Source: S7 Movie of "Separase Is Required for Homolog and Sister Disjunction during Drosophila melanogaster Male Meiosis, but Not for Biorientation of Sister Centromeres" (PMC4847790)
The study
The authors deplete subunits of the protease separase (for example THR, by RNAi) specifically in spermatocytes of Drosophila melanogaster, film the two meiotic divisions, and test what separase does in chromosome separation and in the behaviour of sister centromeres.

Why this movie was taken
It is the control, without THR depletion, for movies of depleted cells. It follows secondary spermatocytes through the second meiotic division, in cysts released from dissected pupal or adult testes into culture medium. Cid-EGFP (green) marks centromeres; His2Av-mRFP, a red fluorescent histone shown here in magenta, marks chromatin. The exact genotype is in a supplementary table not seen here. Single panel with plain grey bars at the sides; spinning disc confocal stacks of 20 planes 1 µm apart, one stack per minute; the printed clock runs from 0 to 101 min. How the planes were combined for display is not stated for the movie. Scale bar 5 µm.

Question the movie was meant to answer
How do the number, spacing and position of the centromere dots, and the arrangement of the chromatin, change over time during an unperturbed second meiotic division?

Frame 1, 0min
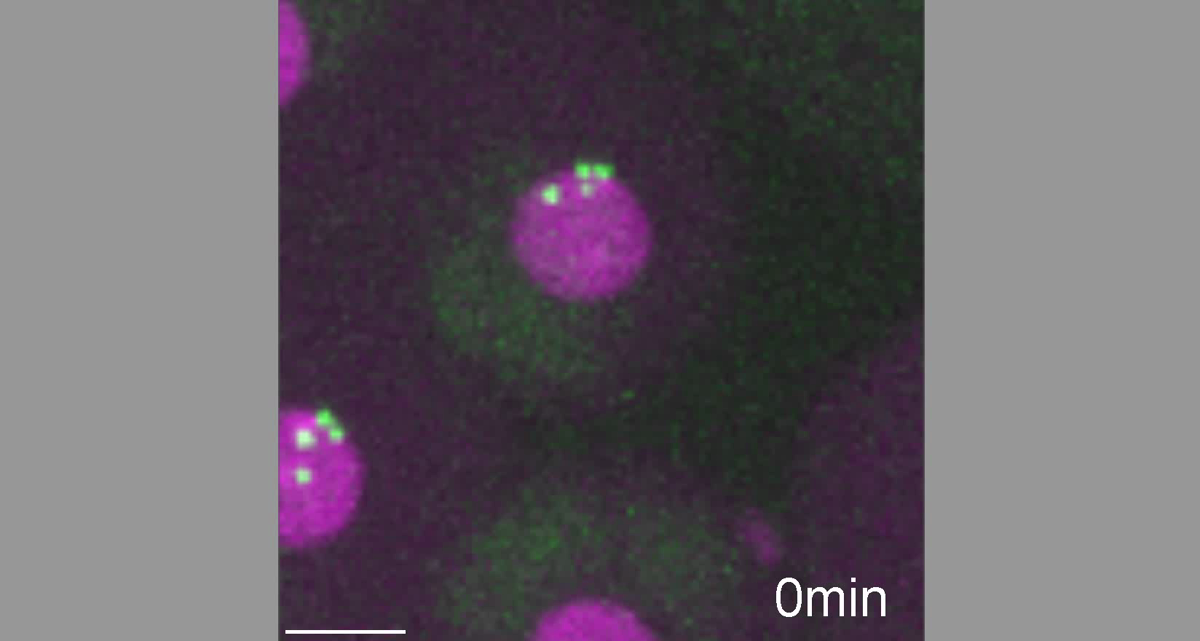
These are secondary spermatocytes, the products of meiosis I, which separates homologous chromosomes. Each should hold four chromosomes (X or Y, 2, 3 and the tiny 4), each made of two sister chromatids still joined around their centromeres. From other work, that link depends on cohesin-type complexes shielded from separase during the first division. In meiosis II, spindle microtubules attach sister kinetochores to opposite poles; once the anaphase-promoting complex destroys securin and cyclin B, active separase is expected to cut the remaining linkage so the sisters part. This control, with THR intact, sets the normal sequence and timing against which depleted cells can be judged.

The central cell is still in the interphase-like interval between divisions: His2Av-mRFP fills a smooth, round nucleus about 5–6 µm across, with no condensed chromosomes. Cid-EGFP marks four centromere dots, as does the neighbour at the edge, matching one dot per chromosome with sister centromeres too close to resolve. In the central nucleus all four gather at one side, two right at its rim. That polarity is probably inherited from anaphase I, when centromeres led the chromosomes to the pole, though tethering to the nuclear envelope near the centrosome could also help maintain it.

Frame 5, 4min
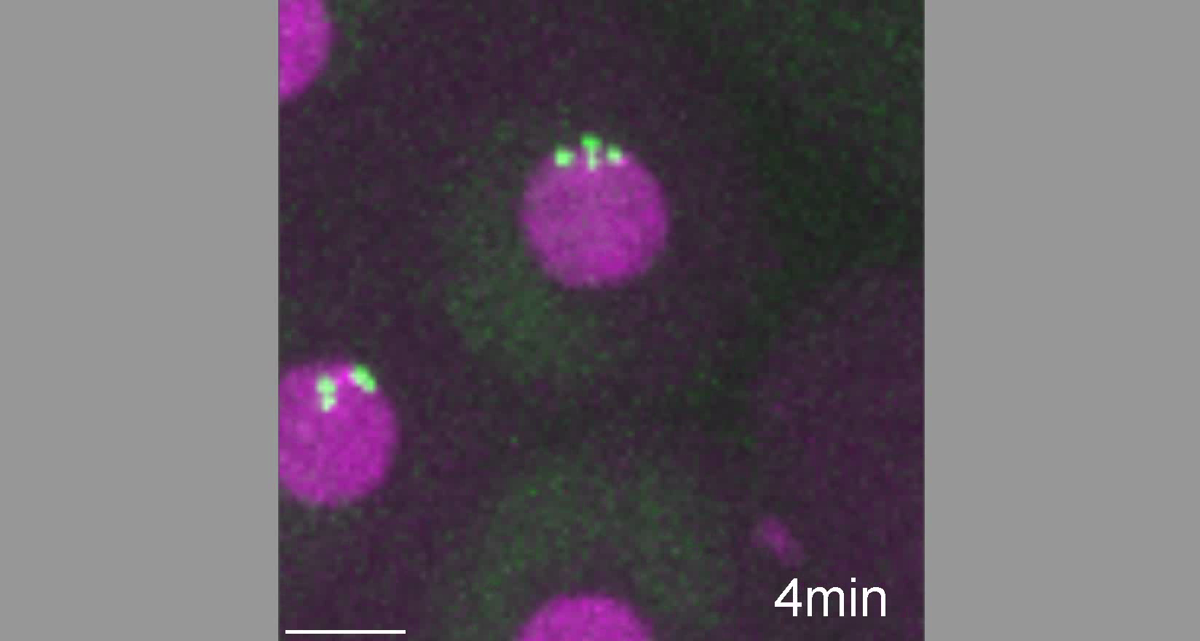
The secondary spermatocytes are still between divisions, and their nuclei are growing. The central nucleus widens steadily from about 5.5 to 5.9 µm and the neighbour also enlarges slightly, probably through protein import. His2Av-mRFP remains smooth and round, with no threads or clumps to suggest that condensation has begun. The central nucleus's four Cid-EGFP dots stay four, so no sister centromeres have visibly separated, as expected if their linkage is intact.

The centromeres are moving as a loose group while keeping to one side of the nucleus. In the central cell they shift outward until they form a small cap at the rim. In the neighbour, the outlying centromere comes from about 1.5 µm to well under 1 µm from its nearest partner, mostly after 2 min. Rotation of the nucleus, bringing the cap into side view, could explain much of this, since the depth of the dots is unknown. Local chromatin motion, or microtubules pulling on the envelope, could also contribute. The persistent clustering fits an inherited or tethered polarity but does not distinguish them.

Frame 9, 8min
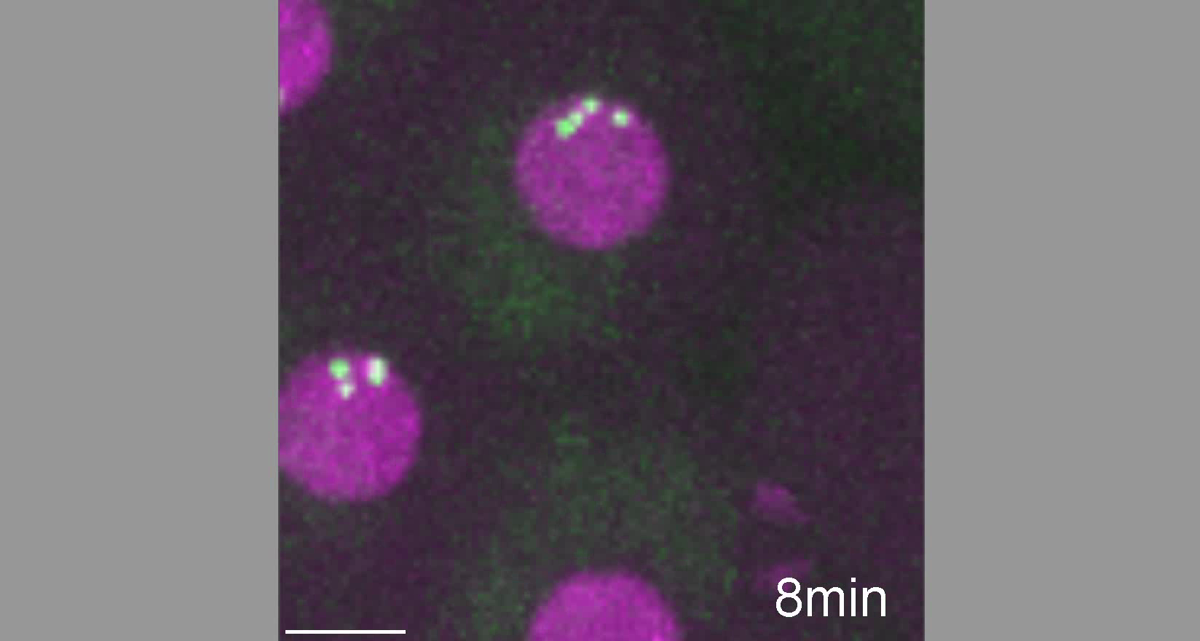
The nuclei are still in the interval between divisions and seem to be growing slowly. Both whole nuclei widen from about 6 to 6.3 µm, while His2Av-mRFP stays smooth with no condensing threads. This probably reflects continued protein import and chromatin loosening after meiosis I, although a change of a few percent could partly come from a shift in focus.

The centromeres rearrange within their polar cluster without scattering. In the central nucleus, the dot that stuck out beyond the histone rim lies inside it from 7 min, and the four now form an arc just under the nuclear edge. In the neighbour, two dots part to about 1.3 µm at 7 min and then close up again, while the other two merge into one elongated signal. Nuclear rotation, loosening of a pull on the envelope, or local chromatin motion could explain this. Because four centromeres remain resolvable in the central cell, these spacing changes are between chromosomes; there is no sign of sister separation.

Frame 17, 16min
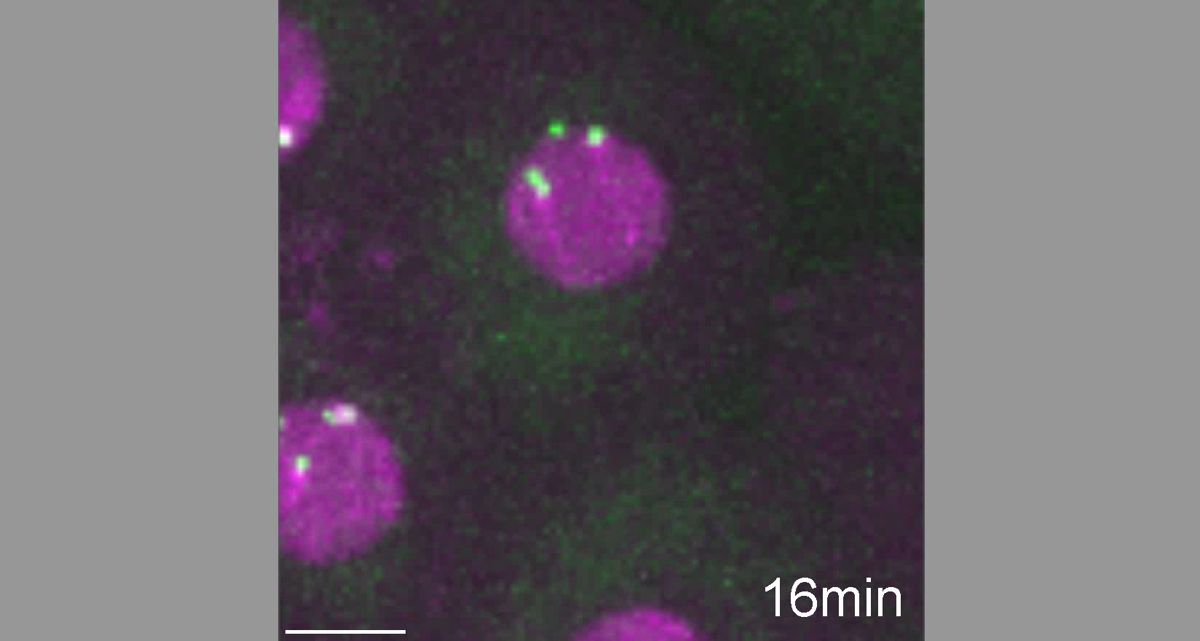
The polar centromere cluster is loosening before division. In the central nucleus, two Cid-EGFP dots slide down the nuclear side from about 11 min, while two stay near the rim. The lower pair overlaps at 15 min and is just resolvable at 16 min. The whole set now spans about 3 µm, up from roughly 2.3. The neighbour's dots also spread apart, though one of its centromeres still touches another. Never more than four dots show per nucleus, so this is movement between chromosomes, not sister separation.

Both nuclei widen from about 6.3 to 6.8 µm, so sustained growth now looks more likely than a focus change. Expansion alone is too small to explain the spreading. The centromeres are probably losing their anaphase I grouping through chromatin motion, rotation, or, speculatively, pulling by separating centrosomes, which are unmarked here.

His2Av-mRFP remains mostly smooth. A few faint brighter specks at 16 min could be early condensation or pericentric heterochromatin, but are too slight to call prophase.

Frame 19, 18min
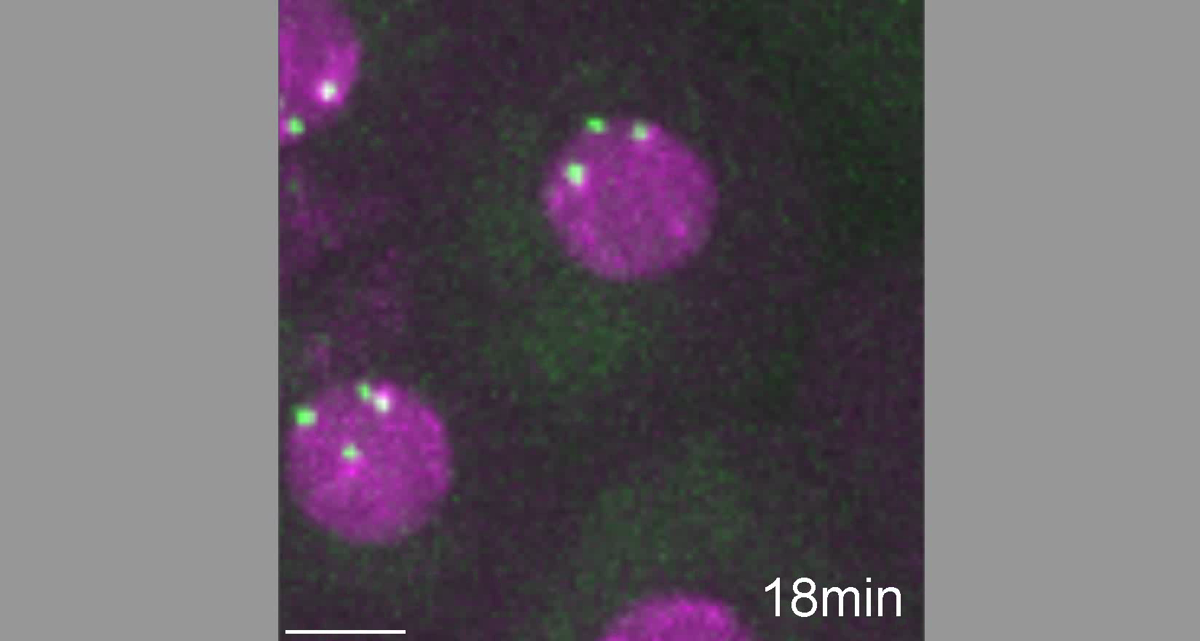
The central and neighbouring spermatocytes are still in interphase, with no sign that sister centromeres are parting. The neighbouring nucleus, now wholly in view, shows four Cid-EGFP dots, one per chromosome. Its two closest dots, about 0.9 µm apart, are therefore two chromosomes rather than separated sisters.

In the central nucleus, the lower two centromeres stay overlapped as one elongated signal at 17 min, then appear as a single compact spot at 18 min. Three spots are now visible, but a centromere is unlikely to have been lost: the two have probably moved together or lined up in depth. The two rim centromeres remain in place, so loosening of the cluster has paused.

His2Av-mRFP is still largely smooth in these two nuclei, now nearly 7 µm across. In the neighbour, a brighter histone patch lies against one of the paired centromeres at 17 and 18 min, which favours pericentric heterochromatin for at least this focus. The corner nucleus is less even: a dense histone mass surrounds one of its centromeres while the rest of that nucleus pales, so it may be starting to condense ahead of the others.

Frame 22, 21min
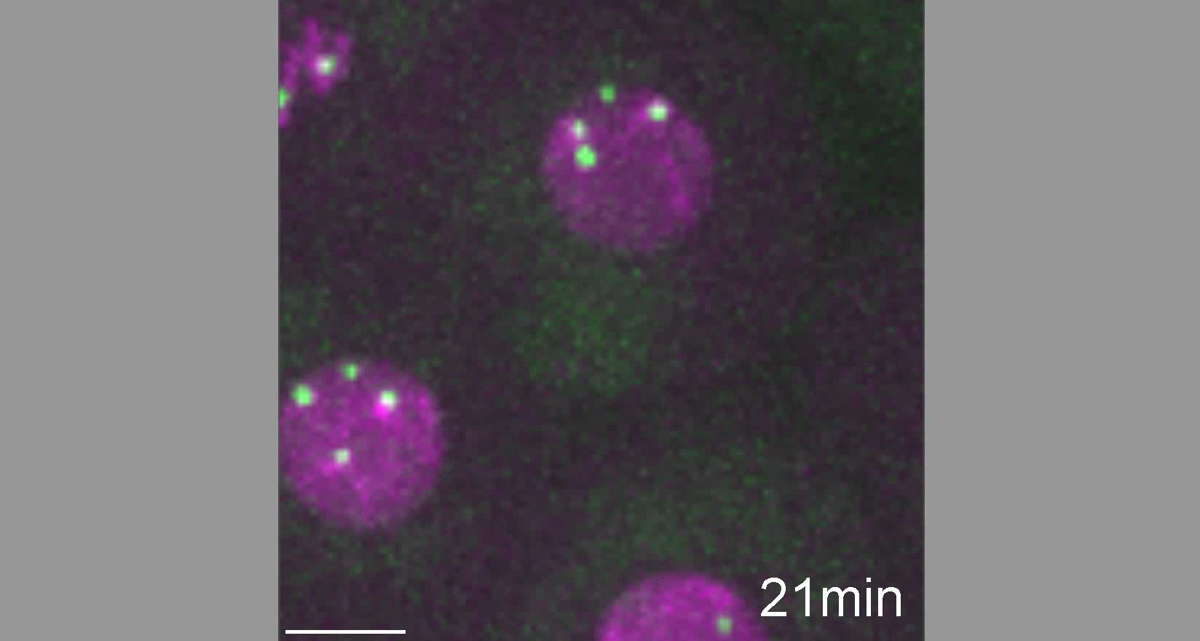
The cells are now beginning to enter meiosis II, not quite in step. The corner cell leads: its nucleus, already patchy around a centromere at 18–19 min, has broken into clumps by 20 min, and at 21 min only irregular condensed chromatin remains, with a centromere in the brightest mass. The diffuse histone pool drains over about two minutes. In other work on these cells, this loss marks nuclear envelope breakdown, which is only partial here: openings form at the poles while the sides persist (PMC5957430). Rising Cdk1–cyclin B activity is the probable trigger.

The central and neighbouring nuclei keep their round outline, but brighter histone patches now stand out around some centromeres and, in the central nucleus, along the far side, probably early condensation. The central nucleus has also begun to lose its diffuse pool, down by roughly 40% from 18 to 21 min; the neighbour has barely started. The central merged spot resolves again into two, about 1.2 µm apart by 21 min, confirming that two chromosomes had overlapped. The neighbour's close pair also parts, to about 1.9 µm. Both nuclei still show four centromeres, so chromosomes are spreading apart while sisters stay together.

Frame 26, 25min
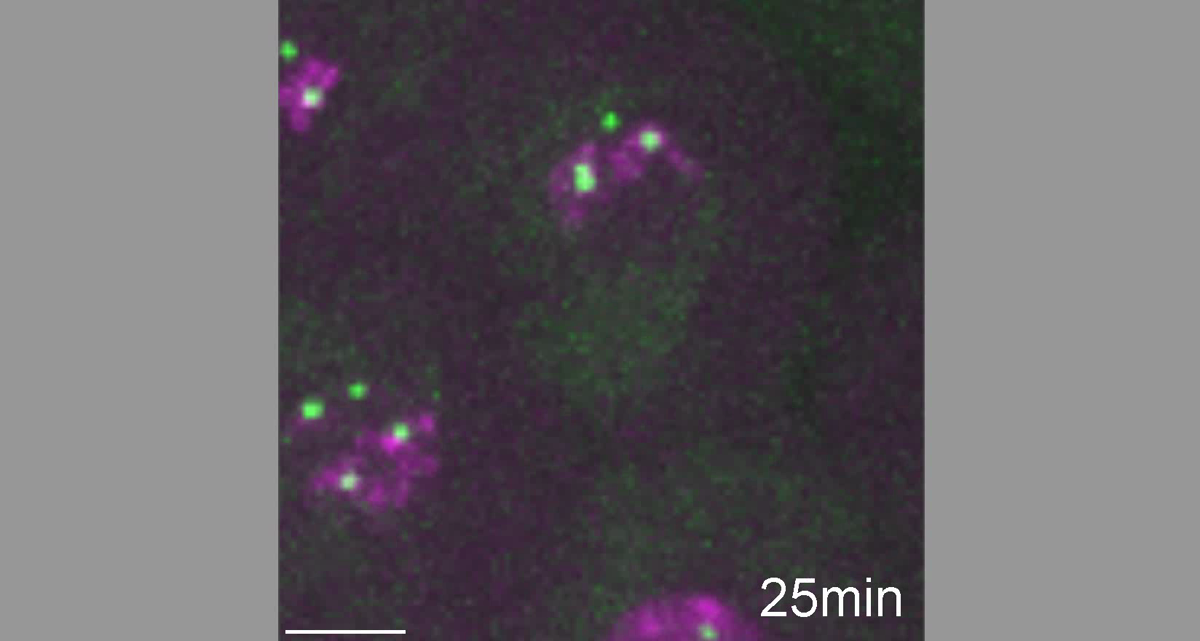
The central and neighbouring cells now follow the corner cell into meiosis II, a few minutes apart. In the central cell, diffuse His2Av-mRFP keeps falling at 22 min and is nearly gone by 23–24 min, leaving condensed chromatin in an arc on the centromere side. The neighbour goes through the same change at 23–25 min, while the partly visible lower nucleus becomes patchier but stays filled. Loss of free histone probably reflects a leaky nuclear barrier as Cdk1 activity rises. The slight stagger fits cyst cells that, from other work, share cytoplasm through ring canals (PMC8870657).

No sister separation is visible. Both cells still hold four centromeres; the central cell's close pair merges, resolves at 24 min and merges again, as two neighbouring chromosomes would. Each set shifts together and keeps its overall arrangement. In other work, microtubules stay out of the nuclear interior for 3–5 minutes after envelope breakdown and kinetochores make only small, concerted movements (PMC5957430), so spindle capture has probably not begun. One Cid-EGFP dot in the central cell and two in the neighbour have little visible histone; tiny chromosome 4 could explain one per cell, and out-of-focus or dim chromatin the other.

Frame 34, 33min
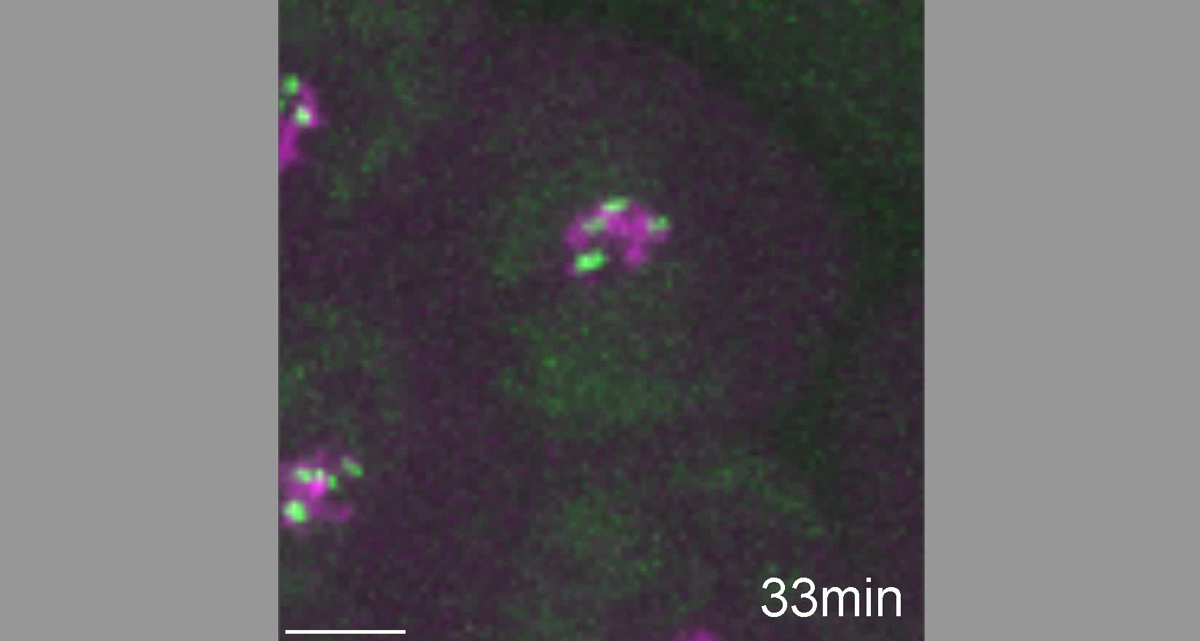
The secondary spermatocytes are attaching their chromosomes to the meiosis II spindle and pulling sister centromeres in opposite directions. In the central cell, centromeres change places quickly from 28 min: one of the close pair has crossed to the far side of the group, another juts out at 29 min, and a chromosome stands apart at 30 min. Such jumps suggest microtubule capture and correction of attachments. By 32–33 min the chromatin has gathered from about 6 to 4 µm across, deeper in the cell. The neighbour collapses similarly between 30 and 32 min, and the lower nucleus loses its diffuse histone by 28 min.

Cid-EGFP dots now stretch into bars or doublets, the clearest with sisters about 0.7 µm apart at 32 min. By 33 min all four central signals are elongated in roughly the same direction, which fits bi-orientation under tension better than chance overlap of chromosomes. Sisters remain close within shared chromatin, so their linkage probably still holds: this is prometaphase to metaphase II, not anaphase.

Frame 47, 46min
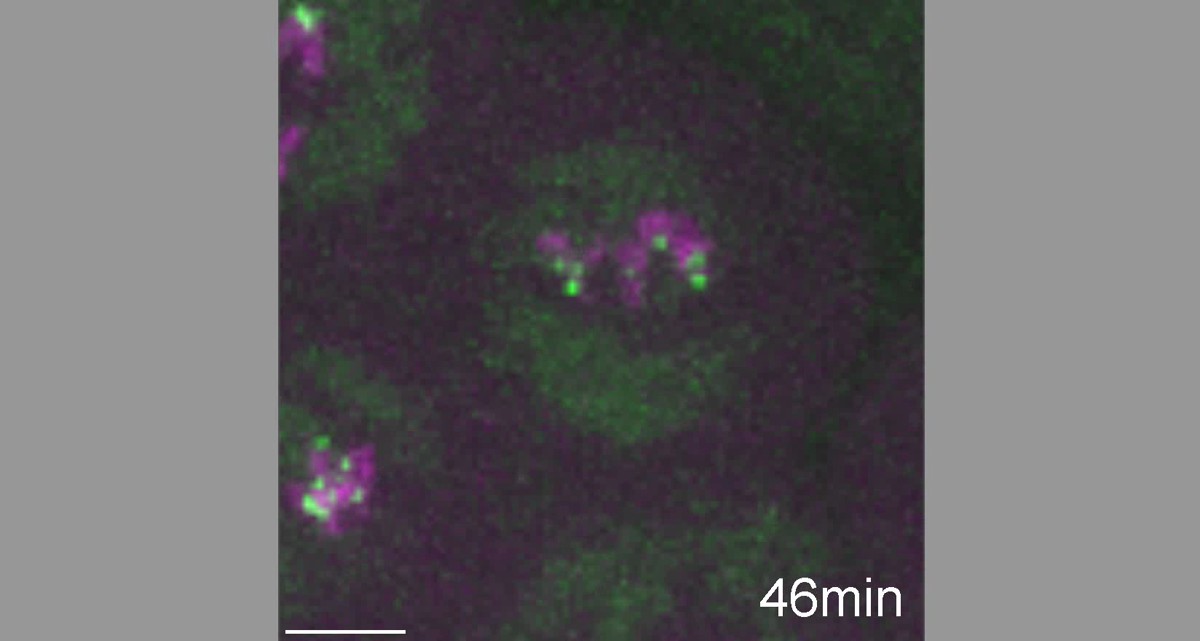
Sister centromeres now separate: the central cell completes metaphase II and enters anaphase II. From 40 to 44 min its four Cid-EGFP signals stack into a plate of side-by-side pairs, the clearest sisters about 0.6–0.9 µm apart; in other work metaphase II sisters average 0.72 µm (PMC5957430). This strengthens the bi-orientation reading, since spacing stays limited while kinetochores pull against intact linkage. One dot stands clear of the plate at 44 min, and at 45 min the pairs open, some sisters already about 2 µm apart. By 46 min centromeres occupy two groups about 5 µm apart, with His2Av-mRFP trailing inward, as expected when kinetochores lead. Such an abrupt release after a stable plate fits separase cutting the remaining cohesin-type linkage, though neither is imaged. Some chromatin with a faint centromere still lies between the groups, either a slower chromatid or one at another depth.

The corner cell starts slightly earlier, stretching at 44 min and forming two chromatin masses by 45 min. The neighbour, which lost its diffuse histone later, shows at least six centromere dots in one compact mass at 46 min, so sisters are resolved but not yet parted poleward. In the central cell, loss of diffuse histone to anaphase took about 23 minutes.

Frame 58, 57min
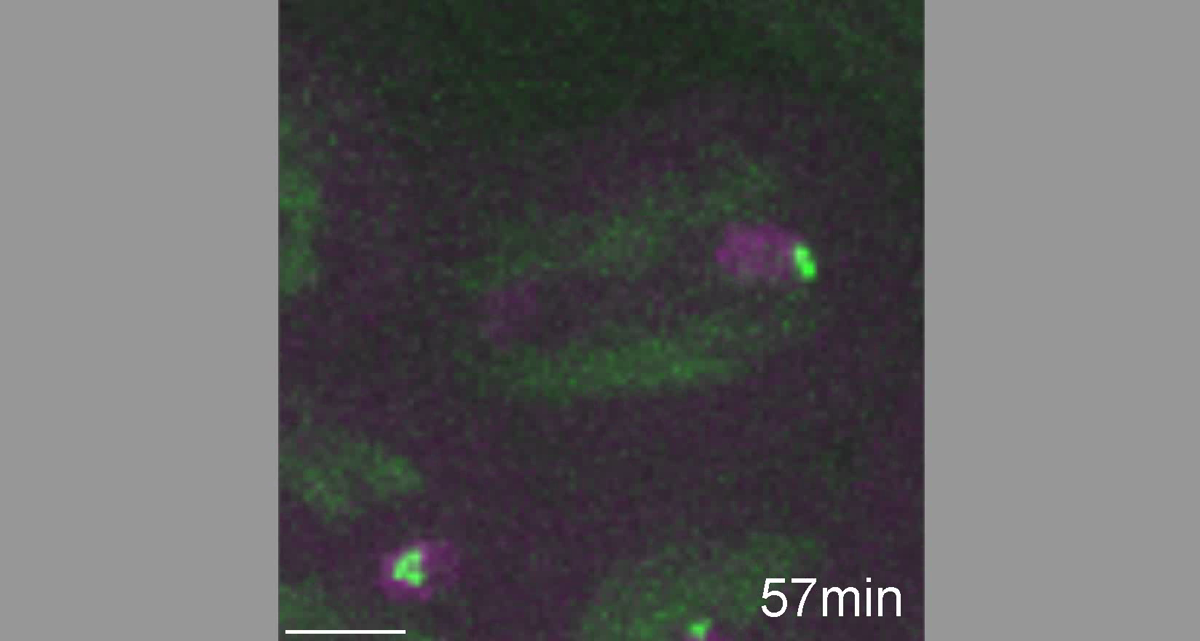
Sister chromatids complete their separation and reach opposite poles. In the central cell, the centromere groups move from about 5 to 10 µm apart by 48 min and about 13 µm by 50 min, then creep to nearly 14 µm by 54 min. This fast-then-slowing course fits kinetochore-microtubule pulling plus spindle elongation, though microtubules are unmarked. The slower chromatin catches up by 50 min, leaving no visible laggard or bridge, so sister linkage appears fully released.

At each pole, centromeres converge into a tight cap ahead of a compact chromatin mass, recreating the polarity seen at the start. The surviving mass becomes smoother by 57 min, possibly early decondensation. The opposite set fades progressively, probably tilting out of depth.

The neighbour splits at 47 min, also about 23 minutes after losing its diffuse histone, and its visible centromeres then cluster closely. Diffuse cytoplasmic signal forms lengthening bands beside the central spindle region, perhaps autofluorescent mitochondria, which in other work line up along the spindle (PMC8870657). From about 54 min the cell outline sinks beside the fading set; this could be the start of cleavage or simply that half leaving focus.

